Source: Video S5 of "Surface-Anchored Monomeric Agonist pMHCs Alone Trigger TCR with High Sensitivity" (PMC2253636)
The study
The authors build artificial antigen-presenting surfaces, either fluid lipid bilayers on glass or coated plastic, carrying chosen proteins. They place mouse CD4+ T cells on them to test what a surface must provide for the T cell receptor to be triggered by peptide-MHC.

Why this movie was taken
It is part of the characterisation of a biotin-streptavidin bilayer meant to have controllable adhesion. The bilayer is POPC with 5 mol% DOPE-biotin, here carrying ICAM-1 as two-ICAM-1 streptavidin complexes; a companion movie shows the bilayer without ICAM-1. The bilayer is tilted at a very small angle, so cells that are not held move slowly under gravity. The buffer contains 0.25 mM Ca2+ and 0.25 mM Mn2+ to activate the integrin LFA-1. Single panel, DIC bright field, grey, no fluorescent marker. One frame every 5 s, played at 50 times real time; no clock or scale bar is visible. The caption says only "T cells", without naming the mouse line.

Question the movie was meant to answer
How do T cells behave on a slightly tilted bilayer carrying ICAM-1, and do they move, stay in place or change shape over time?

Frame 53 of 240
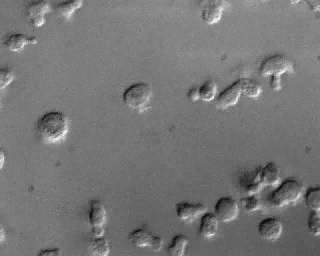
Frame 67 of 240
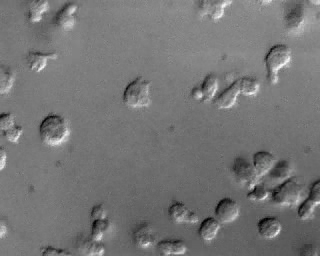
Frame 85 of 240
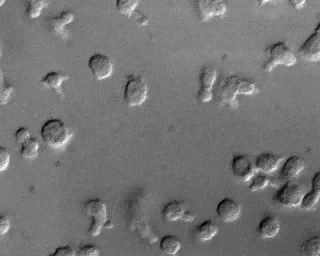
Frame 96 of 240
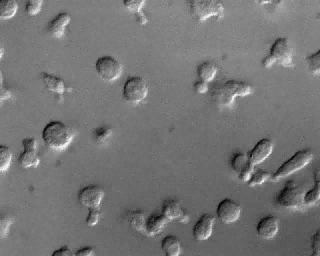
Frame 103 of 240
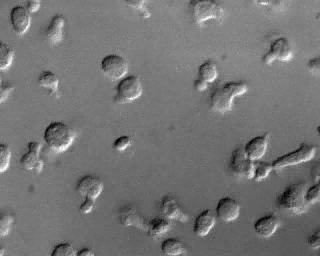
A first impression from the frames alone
A cell creeps in downslope, stops, then retraces its path upslope for about two cell diameters. The cell with the thin process enters from the edge and moves inward in the shared creep direction until about frames 89-96. It then compacts and keeps one short tail on its downslope side. Over the next roughly 2 min (24 captures) it travels back almost antiparallel to its entry, by about two round-cell diameters by eye. The notes caught only half a diameter of this and the summary calls sustained migration rare. Gravity cannot drive the return, so crawling is the likely cause. Upstream LFA-1-dependent migration on ICAM-1 is known under shear flow. Whether a very weak gravitational pull, felt through a fluid ligand, can orient it is unknown. With one cell, chance reversal remains possible.

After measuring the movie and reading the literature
A T cell drifts downhill, then crawls back
On a slightly tilted surface carrying the adhesion protein ICAM-1, one T cell moves in downhill for about 100 seconds, then grows a new tail and travels uphill for about two minutes; nine gripping cells in this one movie are too few to tell whether such cells prefer uphill.

What cannot be answered comes first. The movie has no LFA-1 block, no level slide and no reversed tilt, so the cause is untested. Whether gripping cells prefer upslope was tested and is unresolved.

What is seen is one cell, in one movie, followed without a break from frame 49 to 153. The file holds each 5 s capture twice. Between frames 53 and 93 the cell moves 59 px inward and downslope. Its mean speed, 2.9 px per capture, matches loose round cells nearby (2.6-3.3), and its process points to the downslope side. Passive sliding is the simplest reading, but its heading, 49 degrees, is outside the loose-cell range of -6 to 32. At frames 83-96 it carries two processes, the first retracts, and it leaves with a tail behind it. From frame 95 to 145 it travels 45 px, 1.5 to 2 cell diameters, 44 px of it against the local drift. The first reader's size and direction hold. Retracing does not: the two paths separate by 22 px, about one cell.

Drift cannot carry a cell against itself, a quiet cell shows the stage is steady, and without ICAM-1 no track segment goes upslope (0 of 131). Crawling on ICAM-1 is therefore the likely cause, by inference.

Is upslope special? Of nine gripping cells read by hand, four go up, one down and four stay within 10 px along the slope (p = 0.38). The axis itself is uncertain: loose cells here drift at 15 degrees, those in Video S6 at 91. At 32 or 60 degrees the count is seven to one (p = 0.07); at -6 degrees it is four to four. One phase count reaches p = 0.04, uncorrected and with repeated cells. An earlier whole-track count, three up and four down of eleven, looked null, but it cancels this cell's entry against its return and so cannot rule out a bias. Leaving out two probable sliders that move downslope also favours the upslope count.

The source paper uses the movie only to show adhesion; Figure 5 shows calcium. CD4+ T cells moving against flow on ICAM-1 are known, as is the loose tail said to steer them. What remains is one reversal under tilt and an open question. Tracking many cells with the slide level, tilted and tilted the other way would settle it. I favour ordinary crawling (about 65%) over orientation by gravity (15%) or current (12%).

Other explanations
1. Upslope orientation by gravity (a loose tail pulled downslope), about 15%. For: 4 of 9 gripping cells up, 1 down, and 7 to 1 if the true axis is 32-60 deg; tails of A late, B, F and G lie toward the lower or downslope side (by eye). Against: not significant by cell on any of five axes tried (p 0.07-1.0); Rayleigh p about 0.11 on nine headings; at -6 deg it is 4 to 4; C has its tail upslope and travels down.
2. Upstream orientation in a weak liquid current, about 12%. For: the same lean, and drift points to 15 deg here but 91 deg in S6 (33 tracks, 69-110 deg), so drift may not be gravity alone. Against: no flow is stated; a re-tilted slide gives the same change.
3. Steering by cells arriving at the upper left, about 6%. They are near from about f113 and touch from about f133-149; the turn at f93-97 happens with no contact.
4. Drift of stage or two different cells, about 2%: quiet cell and continuous track speak against.

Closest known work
Nearest opened: PMC6527389 (passages): CD4+ T cells on ICAM-1 migrate upstream at 100 s^-1, downstream on VCAM-1. Same: T cells, ICAM-1, motion against the drift after arrest. Differs: imposed flow, P-selectin and chemokine, population migration index. Left as new: only one described reversal on a tilted fluid ICAM-1 bilayer without stated flow; no orientation is shown.
PMC10651737 (opened, passages): review; detached uropod acting as a wind vane in flow.
PMC8058417 (opened, passages): on ICAM-1, lymphocyte uropods are less adherent and often detached; Mn2+ raises adhesiveness.
PMC5741619 (search opening only): marginal zone B cells go up flow on ICAM-1.
Valignat 2013 (PMC3552278, not readable) and Valignat 2014: known only through citations in a check.
Two searches pairing gravity or tilt with lymphocyte crawling returned no T cell study of it; that is a limited search.

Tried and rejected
First segmentation merged cells and lost the target; replaced by local-variance masks. Automated tracks of isolated tailed cells leaned upslope but had dropped C, a long downslope mover that touched neighbours. The whole-track sign test on 11 hand-read cells was then used as a null; rejected on checking because it cancels entry against return and misses the flagged cell. The phase and gripping-cell tests on five axes replaced it; K and M were left out there as probably sliding, a judgement made after seeing their direction, which favours upslope. Automatic tail angles at f97-99 and after f117 are unreliable. A guessed id opened an unrelated paper.

